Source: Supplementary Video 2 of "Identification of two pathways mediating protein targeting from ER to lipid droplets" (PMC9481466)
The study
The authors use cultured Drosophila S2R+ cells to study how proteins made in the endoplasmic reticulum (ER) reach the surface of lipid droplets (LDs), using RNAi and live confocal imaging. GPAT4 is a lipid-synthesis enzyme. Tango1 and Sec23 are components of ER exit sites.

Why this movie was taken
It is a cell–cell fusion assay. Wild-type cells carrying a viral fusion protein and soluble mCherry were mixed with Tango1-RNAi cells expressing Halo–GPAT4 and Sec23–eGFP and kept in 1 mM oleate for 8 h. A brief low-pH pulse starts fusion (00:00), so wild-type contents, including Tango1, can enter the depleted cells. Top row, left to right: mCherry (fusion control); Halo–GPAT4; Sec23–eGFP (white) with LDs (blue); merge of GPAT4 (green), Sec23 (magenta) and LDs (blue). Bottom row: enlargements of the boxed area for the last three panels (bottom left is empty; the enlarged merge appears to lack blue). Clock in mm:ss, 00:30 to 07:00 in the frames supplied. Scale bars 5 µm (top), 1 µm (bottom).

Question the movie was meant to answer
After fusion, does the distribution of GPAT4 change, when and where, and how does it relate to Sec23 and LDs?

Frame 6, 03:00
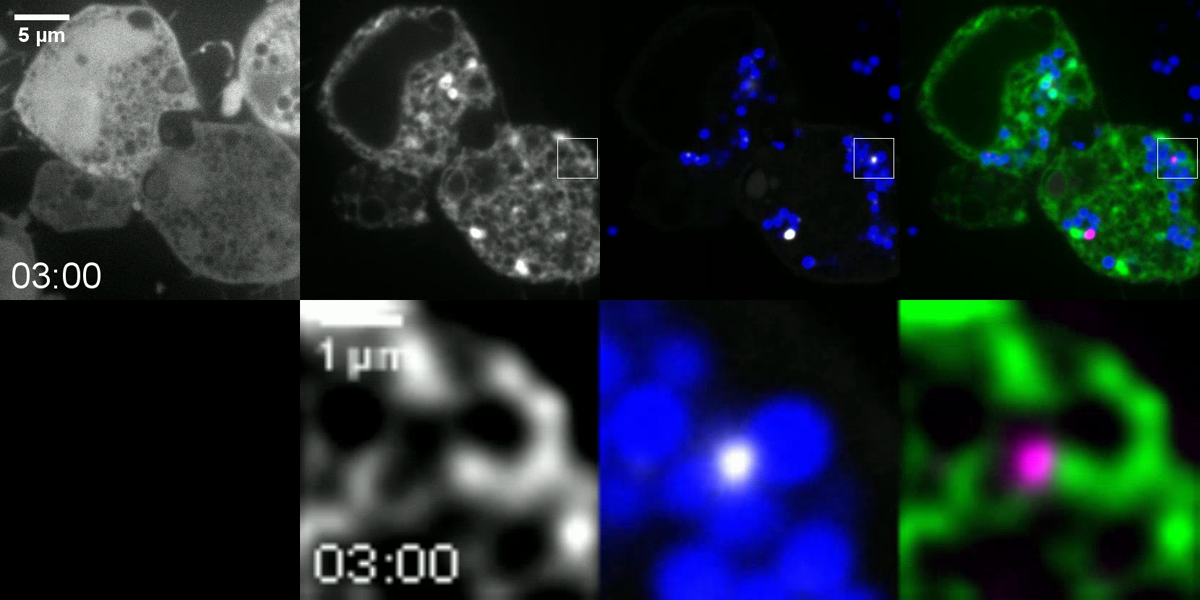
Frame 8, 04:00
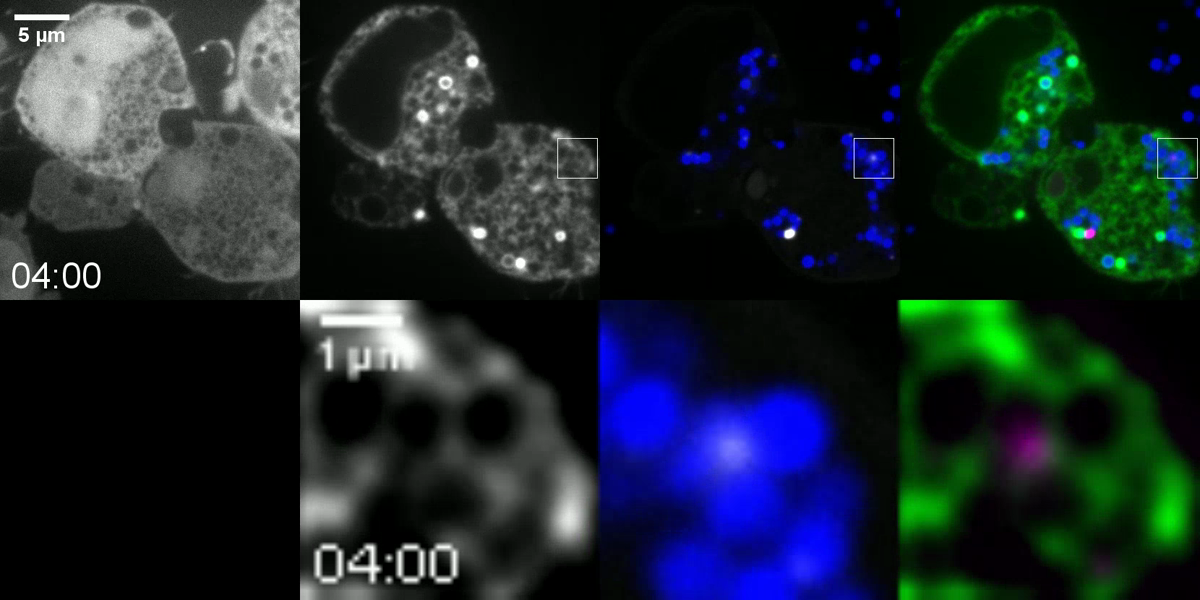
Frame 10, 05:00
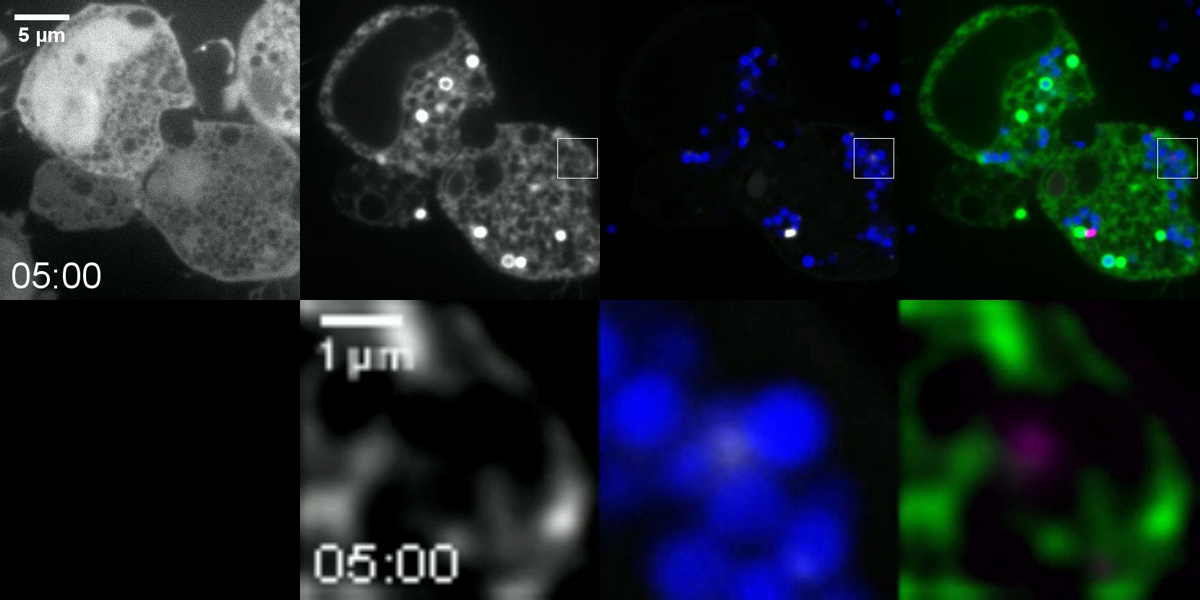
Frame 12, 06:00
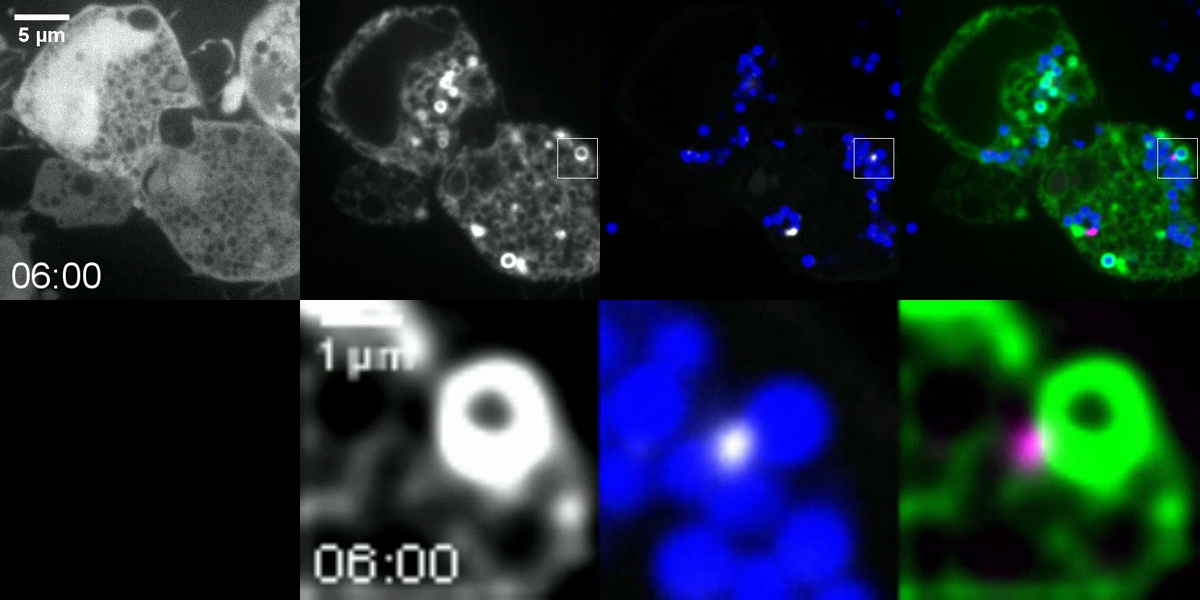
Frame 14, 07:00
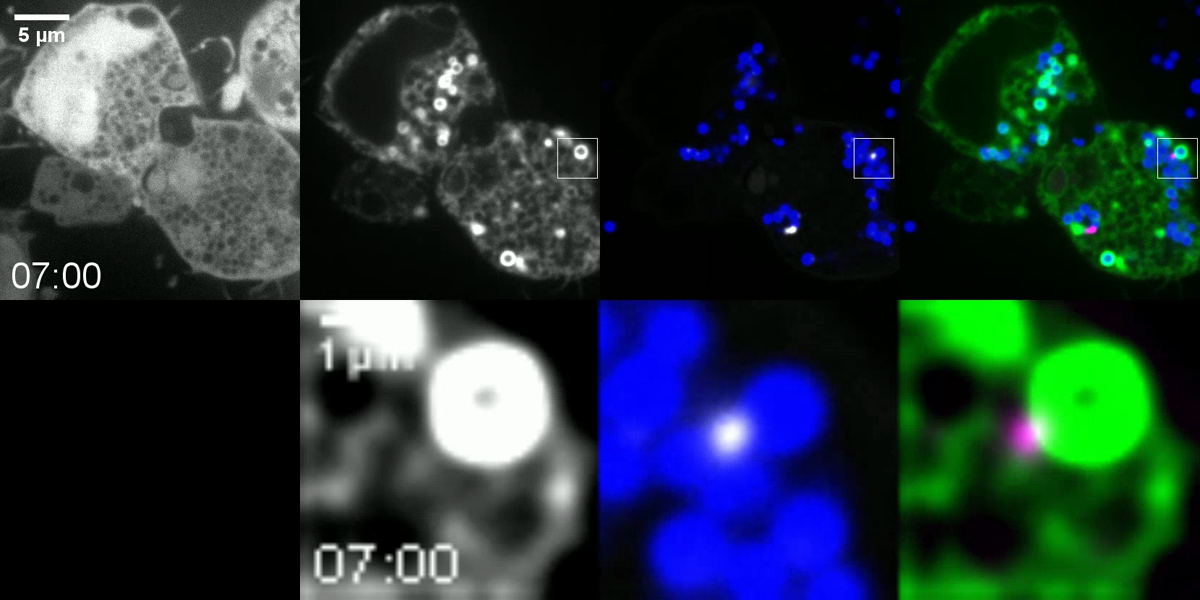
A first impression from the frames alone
Abrupt loading of individual LDs after unequal waits. Seen: the lower-edge LD is bare in frame 7, has a thin closed rim in frame 8 and a much brighter one in frame 9 with little focus change. The boxed LD goes from no rim in frame 10 to a thin closed ring in frame 11 and a saturated one in frame 12. Neighbouring LDs stay bare. Inference: a rare opening step followed by fast filling fits better than slow leakage onto all LDs. Rings are already closed when first seen at 30 s sampling, so spreading round the monolayer is faster than the sampling and the entry point is hidden.

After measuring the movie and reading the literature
Single fat droplets fill after unequal waits
After cell fusion, two well-measured lipid droplets in one cell stayed empty of the enzyme GPAT4 for different times and then filled over about two minutes, a wait-then-fill pattern that a 2014 study had already measured.

What cannot be tested comes first: there is no marker of a connection opening, no 3D stack, no sampling faster than 30 s and no movie without rescue. The claim that neighbours stay bare also failed in one of the two cells.

Lipid droplets (LDs) receive GPAT4 from the endoplasmic reticulum (ER). The reader saw two LDs in a Tango1-depleted cell load suddenly, at different times after fusion with wild-type cells.

The loading is real for both. In the unsaturated overview the lower-edge LD's median rim goes from 75 in frame 7 to 126, 204, 218, 245 and then clips at 252, with its dye area steady. The boxed LD goes from 66 in frame 10 to 121, 184, 200 and 237. Starts are 90 s apart and the gains nearly overlap. 'Abrupt' is too strong: the enlargement is stretched, and filling takes about two minutes or more. Frame 10 is out of plane, but the boxed LD is also dark in frames 8 and 9.

In the larger cell 12 of 15 tracked LDs stay unringed. In the upper cell only 1 of 9 does by the end, although several there flicker with focus. So a rare event is not supported. Relative to LD-free spots, all 12 unringed LDs drift up, from 1.00 to 1.23; against their own surround, 6 rise and 6 fall. A small general gain therefore remains possible, but the two loaders gain about thirty times faster.

Supplementary Video 3, the only comparable movie, repeats the sequence on 1 of 9 tracked LDs clearly; 6 stay low and 2 are ambiguous.

Wait and filling are seen. That the wait ends when a connection opens is inferred. Rings that are closed when first seen do not reveal the entry point, and transfer from bright GPAT4 bodies beside both LDs is not excluded.

The source paper says that GPAT4 enriches rapidly at a subset of LDs and shows this boxed LD frame by frame in Fig. 5f, with named stages in Fig. 5d. I found no waiting times or filling curves there. The same assay in beta-COP-depleted cells, published in 2014, had already given a variable lag of 1-25 min, then filling with a time constant of 3.6 +/- 1 min, modelled as diffusion through several bridges. My fitted time is too poorly bounded to claim a difference.

The finding is already known in kind. What is left is a hint, from two LDs in one cell, that filling speed is constant while waiting time varies; it needs many LDs, in 3D, without clipping.

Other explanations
1. Focus drift revealing LDs already loaded (about 8%). For: shifted frame 10, flickering rings in the upper cell. Against: lower LD blue area steady through its four-frame rise; boxed LD dark in frames 8-9.
2. Slow gain on all LDs with ring visibility as a threshold (about 8%). For: 12 of 12 unringed LDs rise relative to LD-free spots. Against: only 6 of 12 rise against their own surround; the two loaders gain about 30 times faster. Slow gain could coexist with the main account.
3. Transfer from, or fusion with, adjacent bright GPAT4 bodies (about 10%). For: a body touches the lower LD throughout and one overlapped the boxed LD in frames 4-5. Against: the boxed LD filled 2.5-3 min after its neighbour left view. Not tested in 3D.
4. Display stretch: explains the saturated look of the boxed enlargement, not the rise.

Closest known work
PMC3913038 (opened; Wilfling 2014 eLife): nearest. Same fusion assay and cargo, with beta-COP instead of Tango1 depletion: targeting to some pre-existing LDs after a variable lag of 1-25 min, then tau 3.6 +/- 1 min, modelled as diffusion through 5-9 ER connections. Same: lag, subset, filling. Differs: depleted factor, no Sec23 marker. Left as new: only that the form also holds in the Tango1 rescue, and a two-LD hint of equal filling. It cites Wilfling 2013 for the same behaviour at an LD long without the enzymes (PMC3727400 not available). PMC9481466 (opened): source paper. PMC13278972 (opened; Mizrak 2026): single-molecule LiveDrop entry at shared sites on LDs in human cells; concerns entry site, not fusion timing.

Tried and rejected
Enlargement intensities: rejected, saturated by display stretch. First bare count of 17: withdrawn, because it mixed cells and kept duplicate tracks. My earlier statement that the rise of bare LDs relative to ER came only from falling ER signal: withdrawn after the LD-free comparison. Upper-cell kinetics: e.g. (136,145) reads 68, 115, 162, 174 in frames 11-14, but others such as (105,139) fluctuate with focus, so they were not fitted. A 3-pixel panel offset was corrected. The fit does not fix tau. Loss of the Sec23 spot beside the lower LD after frame 5 coincides with a focus change and was not pursued. A first ring count in Supplementary Video 3 crashed and was rerun.

